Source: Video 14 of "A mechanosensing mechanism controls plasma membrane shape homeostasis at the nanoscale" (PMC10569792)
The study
The authors grow fibroblasts on a fibronectin-coated elastic PDMS sheet, stretch the sheet by 5% equally in all directions using vacuum, then release it, which compresses the cells. They film the plasma membrane and test which proteins affect how it behaves.

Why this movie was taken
It belongs to a set in which cells were treated with different inhibitors. This mouse embryonic fibroblast comes from an IRSp53-null line in which untagged IRSp53 was put back (IRSp53-/-R). It was treated with 25 µM CK-666, an Arp2/3 inhibitor, for 30 min beforehand. The drug is not printed in the frames, and no untreated cell is shown. EGFP-membrane (greyscale) marks the plasma membrane. Left: whole cell, scale bar 20 µm; right: magnification of the red box. Live widefield fluorescence, 60× water-dipping objective. The methods give one image every 3 s, with 3 min of stretch and 3 min after release; the printed clock runs from 00:00 ("Relaxed") to 09:00 min ("Release").

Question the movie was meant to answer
With Arp2/3 inhibited, how does the plasma membrane look before, during and after stretch, and how does it change over time after release?

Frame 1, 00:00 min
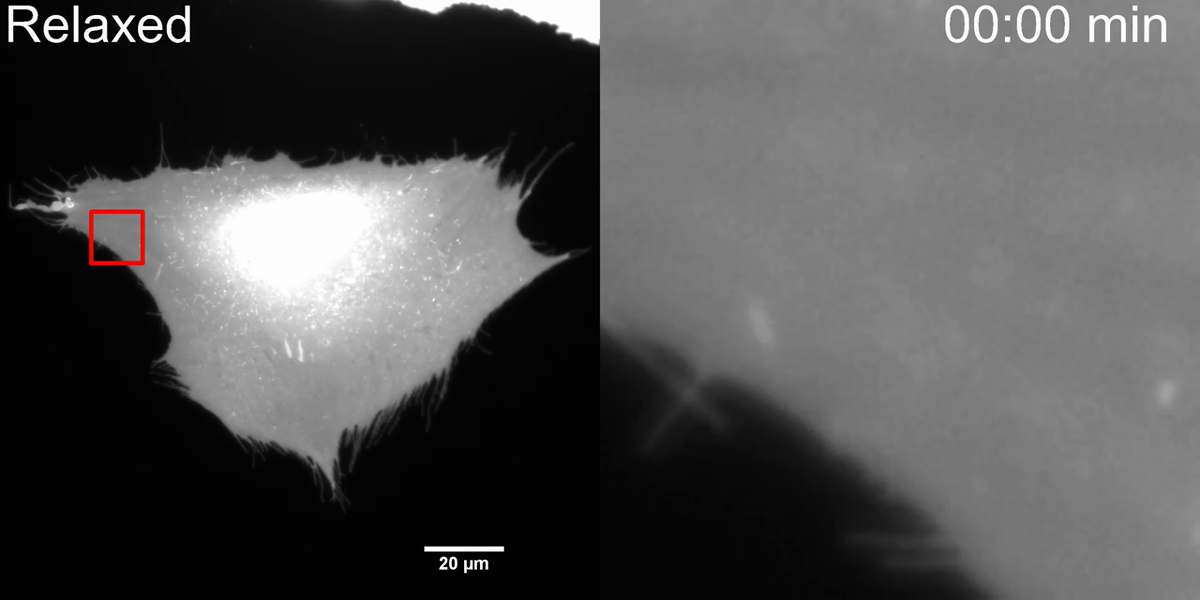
This fibroblast is spread and anchored at its tips, and its thin peripheral membrane is nearly smooth, which gives a clean baseline there. In such cells the lipid bilayer tolerates only a few percent of area strain, so it copes with stretch by unfolding small reserves or adding membrane from internal stores. When a stretched sheet is released, the adherent cell is compressed and its membrane has surplus area. In other work this surplus buckles passively into reservoirs 0.5-1 µm across, which cells then resorb using ATP and actin (PMC4490354). Curvature-sensing IRSp53 can link bent membrane to actin regulators, and Arp2/3 nucleates branched actin that could push such folds flat. IRSp53 is restored here and Arp2/3 is inhibited, so the test is whether folds still form and clear.

The cell has concave edges between its anchored corners, fringed by thin filopodia or retraction fibres. It shows no broad lamellipodium, which fits low Arp2/3 activity but does not prove it. EGFP-membrane saturates over the thick cell centre, probably including internal membranes. About a hundred puncta and short rods lie around it, reaching into the flanks, and may be vesicles or dorsal protrusions. In the magnified periphery the signal is even, apart from one short rod and one spot, so this region holds few folds before stretch although the cell as a whole is not free of membrane structures.

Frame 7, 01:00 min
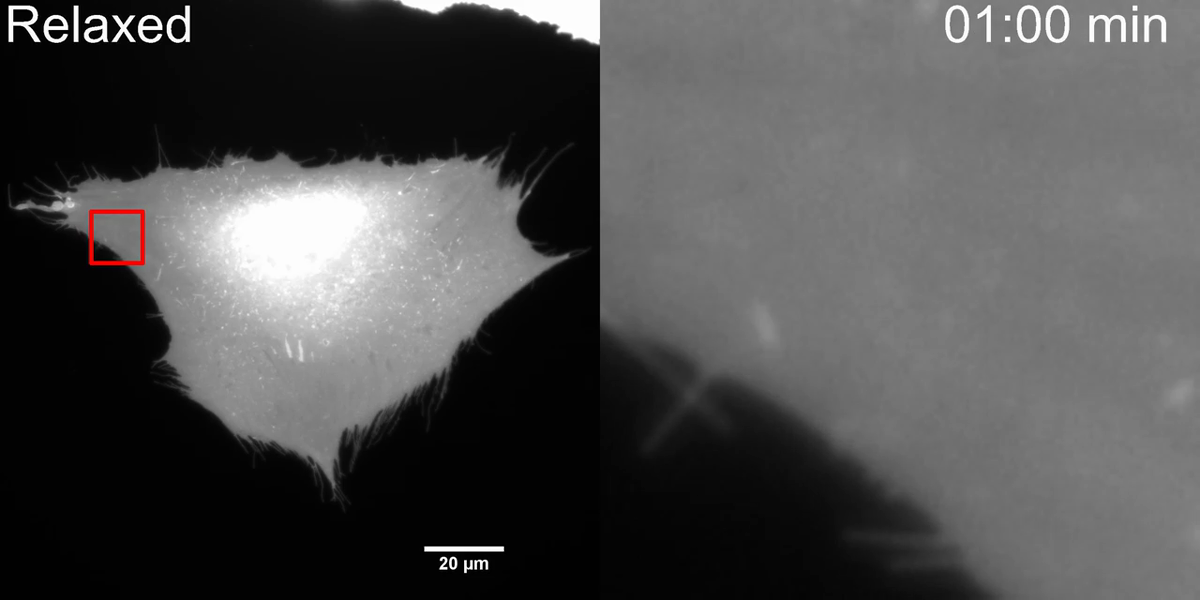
The fibroblast holds a steady state before stretch: over a minute its edge neither advances nor retracts, its anchored corners stay put, and nearly every fringe fibre keeps its length and place. Such stillness fits an edge held by adhesions and actomyosin tension with little branched-actin protrusion, as expected under CK-666, although a quiescent untreated fibroblast could look similar over one minute.

Most of the short rods and puncta around the cell centre are also held in place. Outside the saturated zone nearly all still have signal within about half a micrometre of where they lay, although many have tilted or changed shape. Rods that sway on fixed sites fit small dorsal protrusions or ridges of the plasma membrane better than carriers travelling through the cytoplasm, though docked vesicles could also stay put and the few that move farther may be traffic. The two thick rods below the centre do not move. In the magnified periphery the membrane remains smooth and its lone rod persists, so folds are not forming spontaneously there. The slightly smaller saturated area over the centre probably reflects bleaching rather than membrane loss.

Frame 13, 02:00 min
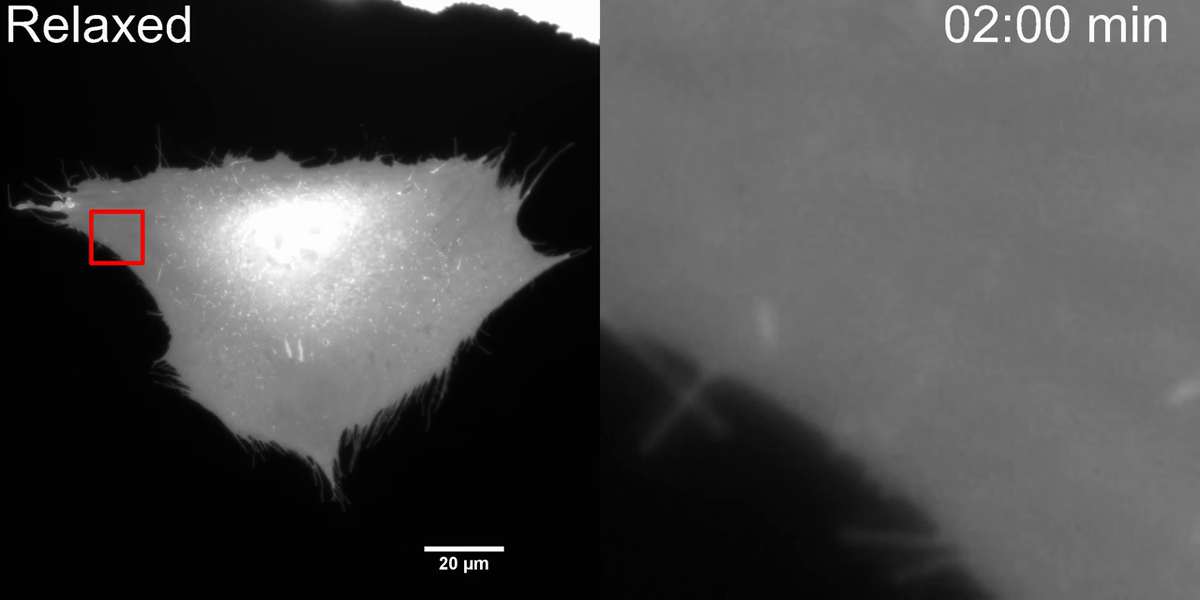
The fibroblast stays mechanically quiet through a second minute of rest. Its edge, anchored corners and fringe fibres hold their positions, so adhesions and contractile tension remain balanced, with no lamellipodial protrusion. The peripheral membrane is still smooth, meaning any folds that appear after release can be separated from this resting state.

The rods and puncta around the cell centre keep nearly all their sites for a second minute while some tilt or reshape, which strengthens the reading that many are attached dorsal protrusions or ridges rather than moving carriers. The lone peripheral rod does the same: it has tilted slightly but stays in place, as a short protrusion or tubule held at one end might. The marker cannot show whether any of them has an actin core.

Several dark patches now stand out over the thick centre, a few of them faintly visible a minute ago. They are probably vacuoles or other organelles that exclude the membrane marker, or nucleoli, revealed as bleaching or a small focus change lowers the saturated signal, rather than newly formed compartments.

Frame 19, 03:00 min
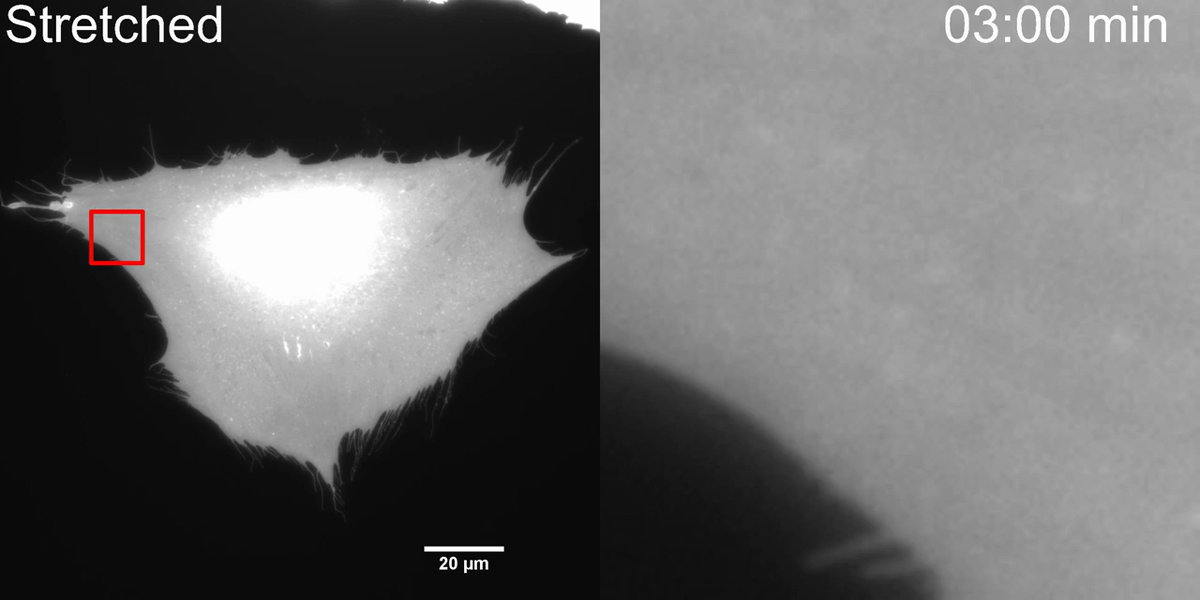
The stretched sheet now carries the fibroblast outward while its adhesions hold. The whole outline has widened, with the footprint about 4% larger and the tips up to about 2 µm farther out, yet the corners and most fringe fibres persist, so the substrate is pulling the cell rather than the cell spreading by protrusion. No lamellipodium appears.

The cell has also lost most of its small surface structures. About three quarters of the distinct rods and puncta outside the saturated centre have dropped below half their resting contrast, and many are gone, together with the lone rod in the magnified region and the crossed fibres at the nearby edge. So many attached structures disappearing in step with the stretch fits slack membrane being pulled flat to cover the larger footprint, as ruffles are in other stretched cells (PMC4490354). Slight blur may hide some of the faintest.

The thick rods below the centre survive, the right one now kinked, so this strain does not unfold every structure; they may be stiffened by a core. The brighter signal, background included, reflects imaging rather than added membrane, and it hides the central zone and its dark patches.

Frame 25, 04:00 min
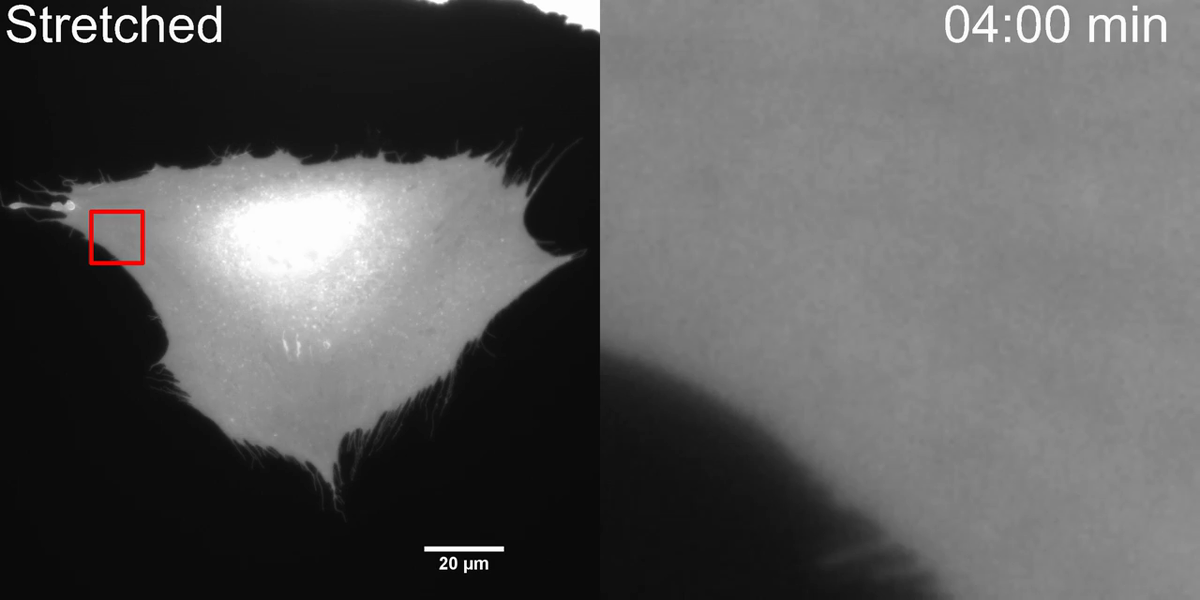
The fibroblast holds its stretched shape: its footprint, tips, concave edges and nearly all of its fringe fibres stay where they were a minute ago. Its adhesions therefore bear the sustained load without obvious slipping, and no lamellipodium advances.

The membrane reserves stay spent. The lone rod in the magnified periphery has not returned, and the rods and puncta that lay on either side of the cell centre at rest are still mostly missing although the signal there is no longer saturated, so brightness alone did not hide them. Slight blur at the magnified edge could still conceal very small folds. In other cells, sustained stretch can draw on caveolae or exocytosis to supply membrane and ease tension, but this marker at this resolution cannot show whether that is happening here.

The thick rods and a small ring beside them below the centre persist, strengthening the view that they are stable structures rather than slack membrane. As the overall signal dims, probably through bleaching or an imaging change, faint puncta close to the centre and dark patches within it can be seen again, so these central compartments were masked rather than lost.

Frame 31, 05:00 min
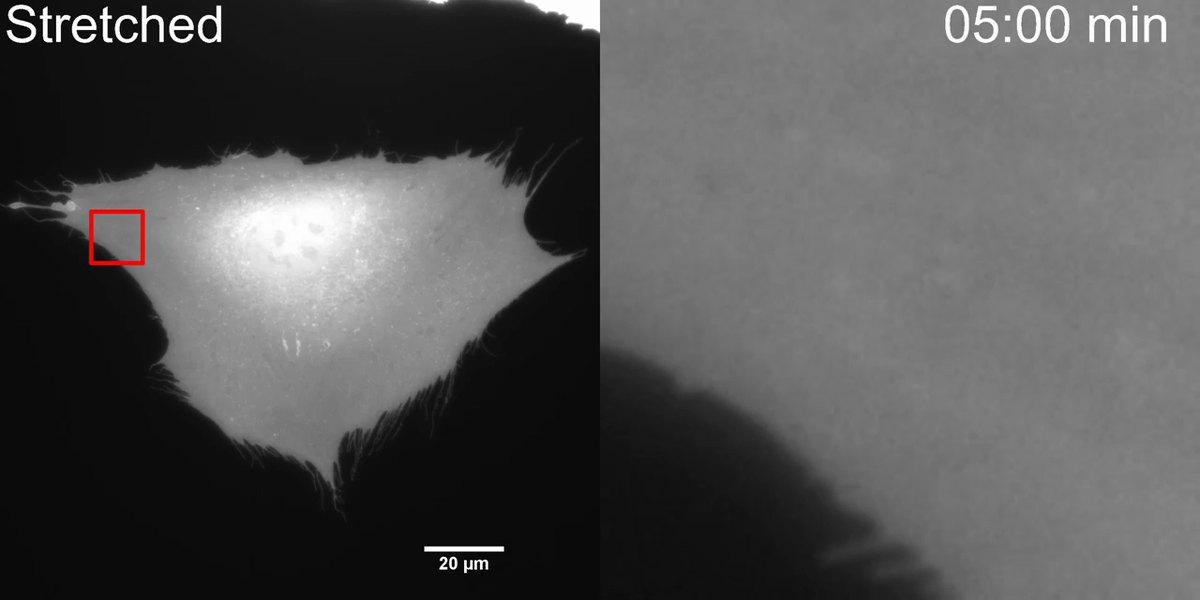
The fibroblast keeps bearing the sustained load without visibly remodelling its outline: its anchored tips, concave edges and fringe fibres hold their places, and no lamellipodium forms. The magnified edge is sharper than a minute ago, yet the thin membrane beside it still shows no folds or rods. The short rods that flanked the cell centre at rest are also still mostly missing in this sharper image. Blur is therefore a weaker explanation for their absence, and the cell enters release from a smoother state than it had at rest. The membrane may have adjusted its area or tension since the stretch, but the marker cannot report this.

Only faint puncta remain close to the centre, while the thick rods and ring below persist. Whether traffic continues there cannot be judged from images a minute apart. As the signal dims further, about half a dozen dark patches a few micrometres wide emerge from the saturated centre. Their size and clustering would fit nucleoli, seen against membrane or leftover soluble signal around them, as well as vacuoles.

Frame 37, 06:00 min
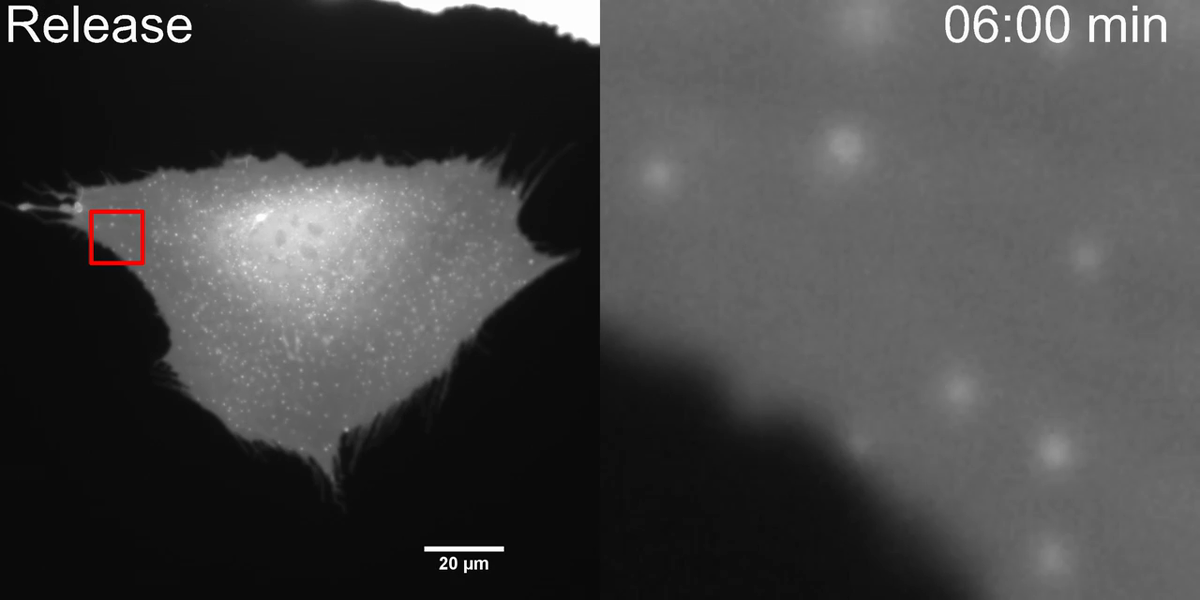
The fibroblast's membrane has buckled into hundreds of discrete spots now that the released sheet compresses the cell. Its tips have moved slightly inward with the sheet while the overall outline is kept, so the cell still adheres and its membrane must fit a smaller footprint. The smooth magnified periphery now carries several separate spots, about a micrometre across including blur, and similar ones dot the whole cell, as expected if surplus area is stored locally all over the surface. With three minutes still to run, release was probably seconds ago, which favours passive folding over trafficking. Folding evidently does not require full Arp2/3 activity; whether clearing does remains to be seen.

The softer edges and fringe fibres show a focus shift, but that alone would hardly create spots throughout a previously smooth periphery. The spots could point outward or inward.

As saturation falls, the dark patches lie within an even, rounded central zone, favouring nucleoli. The intense patch beside it is probably a Golgi or recycling compartment.

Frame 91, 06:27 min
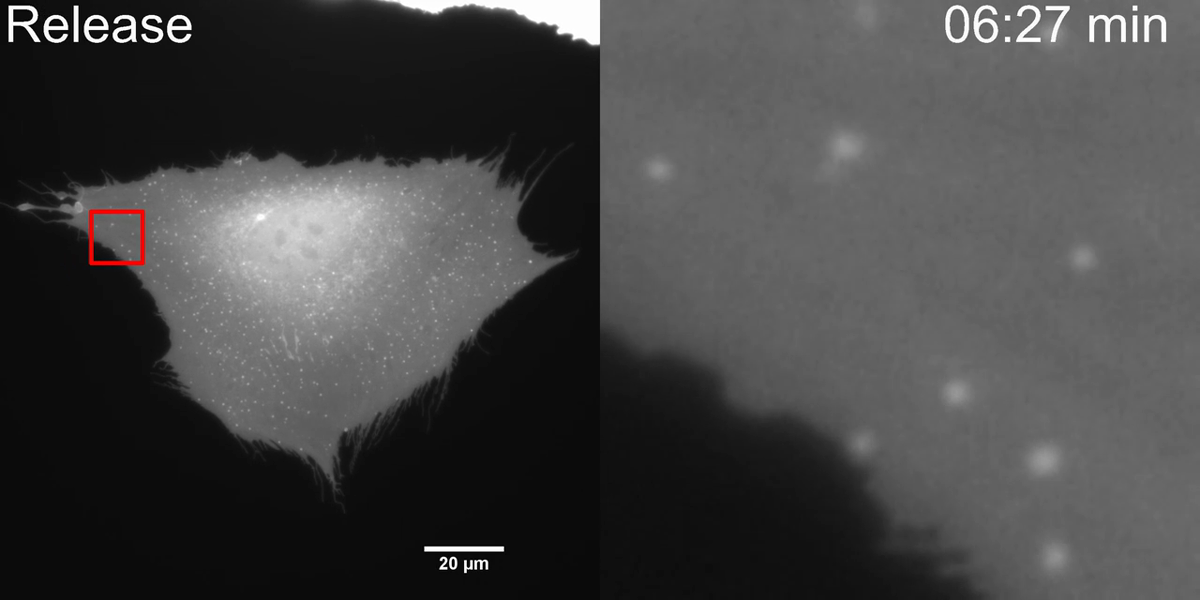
The fibroblast keeps the membrane folds made at release: over 27 s, all of those in the magnified periphery stay recognisable, within a few tenths of a micrometre of where they started. Such near-fixed positions fit local buckles pinned by the cortex or neighbouring membrane attachments better than freely moving vesicles, though docked vesicles would also stay put. One fold shows a short tail, suggesting a tubule or bud partly lying on its side.

The folds now look about 0.5 µm wide at half height, mainly because focus recovered within 3 s of the last note rather than because they shrank. The same recovery reveals the fold at the cell edge more clearly and restores the fringe fibres.

Once in focus, the folds lose little strength relative to the membrane around them, and across the cell nearly all (about 97%) keep at least half their starting contrast. In companion cells from the same study without CK-666, a human fibroblast and an IRSp53-overexpressing mouse fibroblast, a quarter to over a third of folds have already dropped below half by this time. Clearing is therefore probably slow here from the start, although these cells are not exact controls. The outline holds with no lamellipodium.

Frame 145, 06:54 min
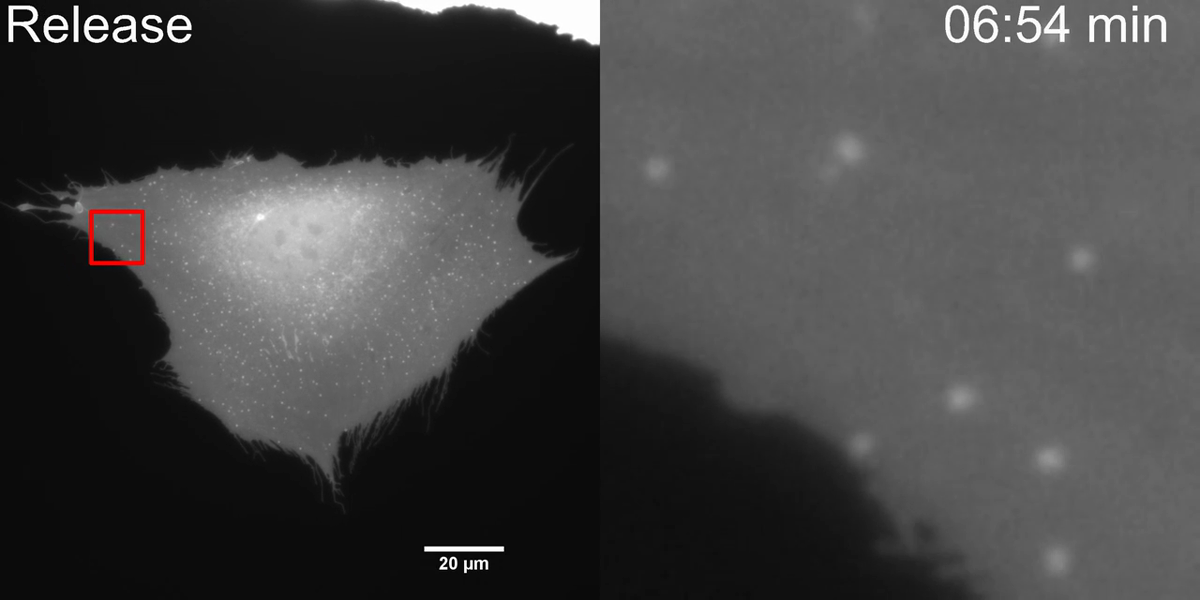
The fibroblast still stores most of its surplus membrane in folds nearly a minute after release. Every distinct fold in the magnified periphery persists and shifts by less than about 0.15 µm during this interval, which strengthens the case for structures held by the cortex or membrane attachments over free vesicles. Their contrast against the membrane hardly changes, so the lower brightness is bleaching shared with the surrounding membrane.

Clearing has begun elsewhere but is sparse: across the cell about one fold in eight has now lost more than half its contrast while the cell edge stays as sharp as before. In companion cells without CK-666 more than half have done so by this time, which suggests that weak branched-actin assembly slows the process here.

The tailed fold resolves as a main spot with a fainter companion, which could be a bent tubule or two neighbouring folds; fission is not shown. The cell edge remodels only locally: a small gap opened among its short fringe fibres and stayed, while nearby scalloped edge became smoother. Small-scale retraction and edge tension probably suffice, and no lamellipodium forms.

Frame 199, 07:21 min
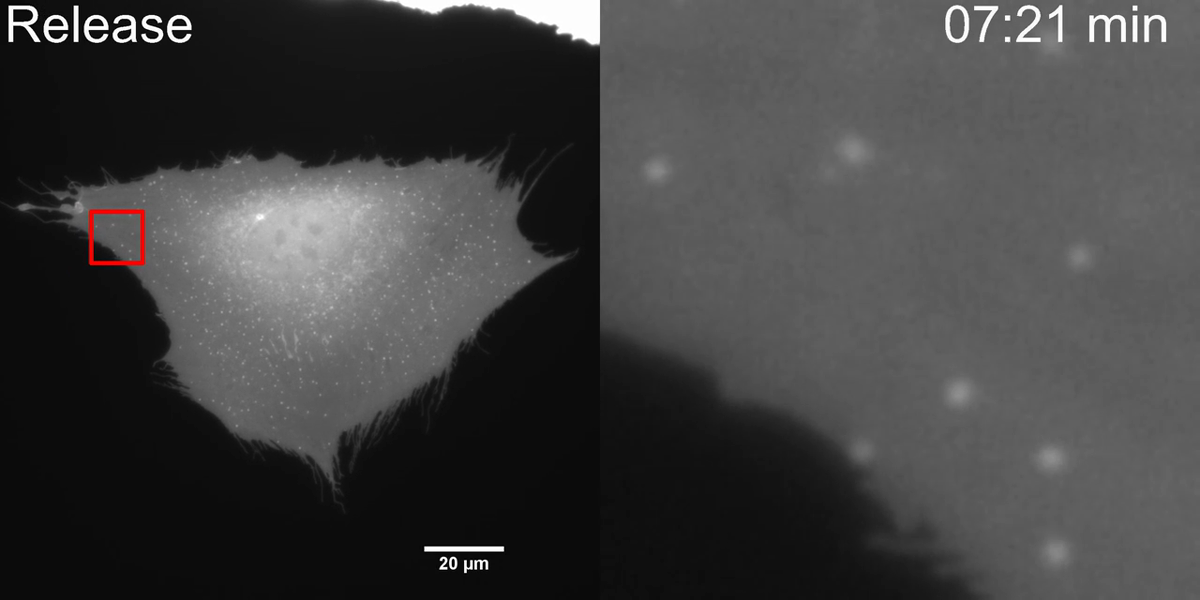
The fibroblast still holds most of its surplus membrane in folds about 80 s after release. All seven distinct folds in the magnified periphery survive, and no new fold clearly appears there, which fits a store made in one burst by compression rather than one continually renewed.

The folds are held but not frozen: the two nearest the fringe fibres have crept about 0.15 µm closer together, beyond measurement scatter of a few hundredths of a micrometre, so the cortex or membrane that holds them can slowly flow.

The fading is uneven. The main spot of the tailed pair and the fold toward the cell interior have weakened against the membrane, while the folds nearer the fringe fibres keep their contrast. Shared bleaching cannot explain this, so slow flattening or tilting of individual folds is likely. Across the cell about 85% of folds still keep at least half their starting contrast, against roughly a fifth in companion cells without CK-666 at the same time, so clearing here is under way but strikingly slow.

The small gap among the fringe fibres has partly narrowed as the fibres shifted. The outline and anchored tips otherwise hold, without a lamellipodium.

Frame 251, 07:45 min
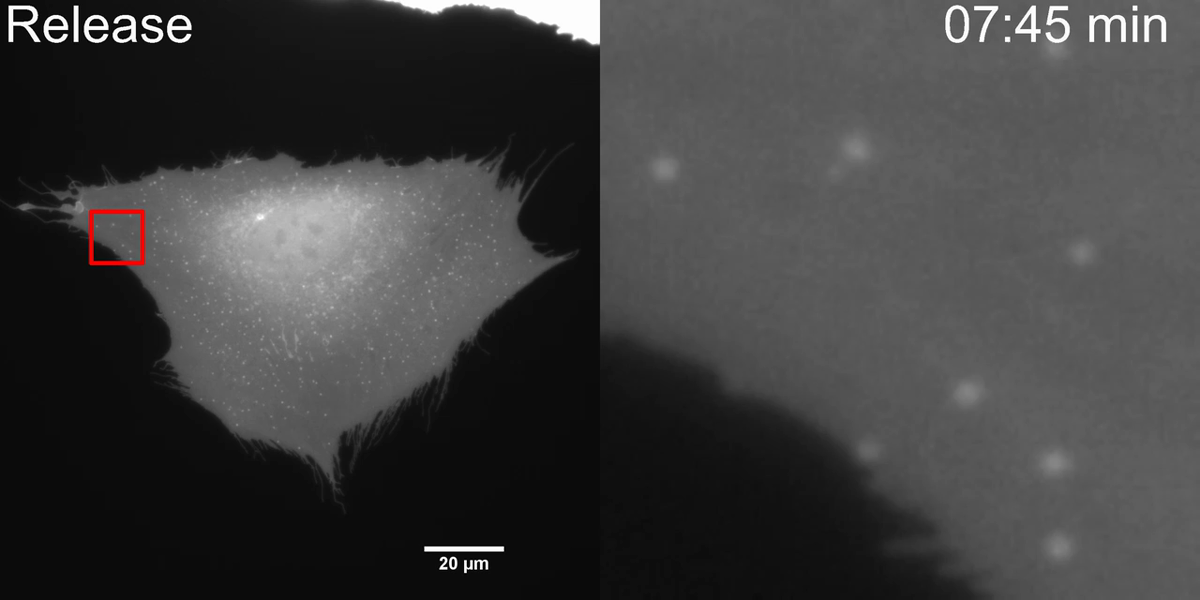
The fibroblast still carries its surplus membrane as held folds about 105 s after release. All seven distinct folds in the magnified periphery remain, along with the faint companion of the tailed one. The two nearest the fringe fibres have drawn about 0.2 µm closer in this interval, while the others move little, so stage jitter or whole-cell movement cannot explain it. Slow local flow of the cortex or membrane probably carries them.

The folds nearer the fringe fibres look dimmer only because the membrane around them dims equally; their contrast is unchanged. Those that weakened earlier, including the main spot of the tailed pair, now hold steady. Fading therefore remains a property of particular folds rather than of all. Across the cell about four in five keep at least half their starting contrast, so clearing under CK-666 is gradual.

At the edge, a small membrane tooth among the fringe fibres disappeared within a few seconds and left a smoother gap, and the scalloped stretch nearby has lost about a quarter of its roughness, probably by local retraction and infilling under edge tension. No lamellipodium forms.

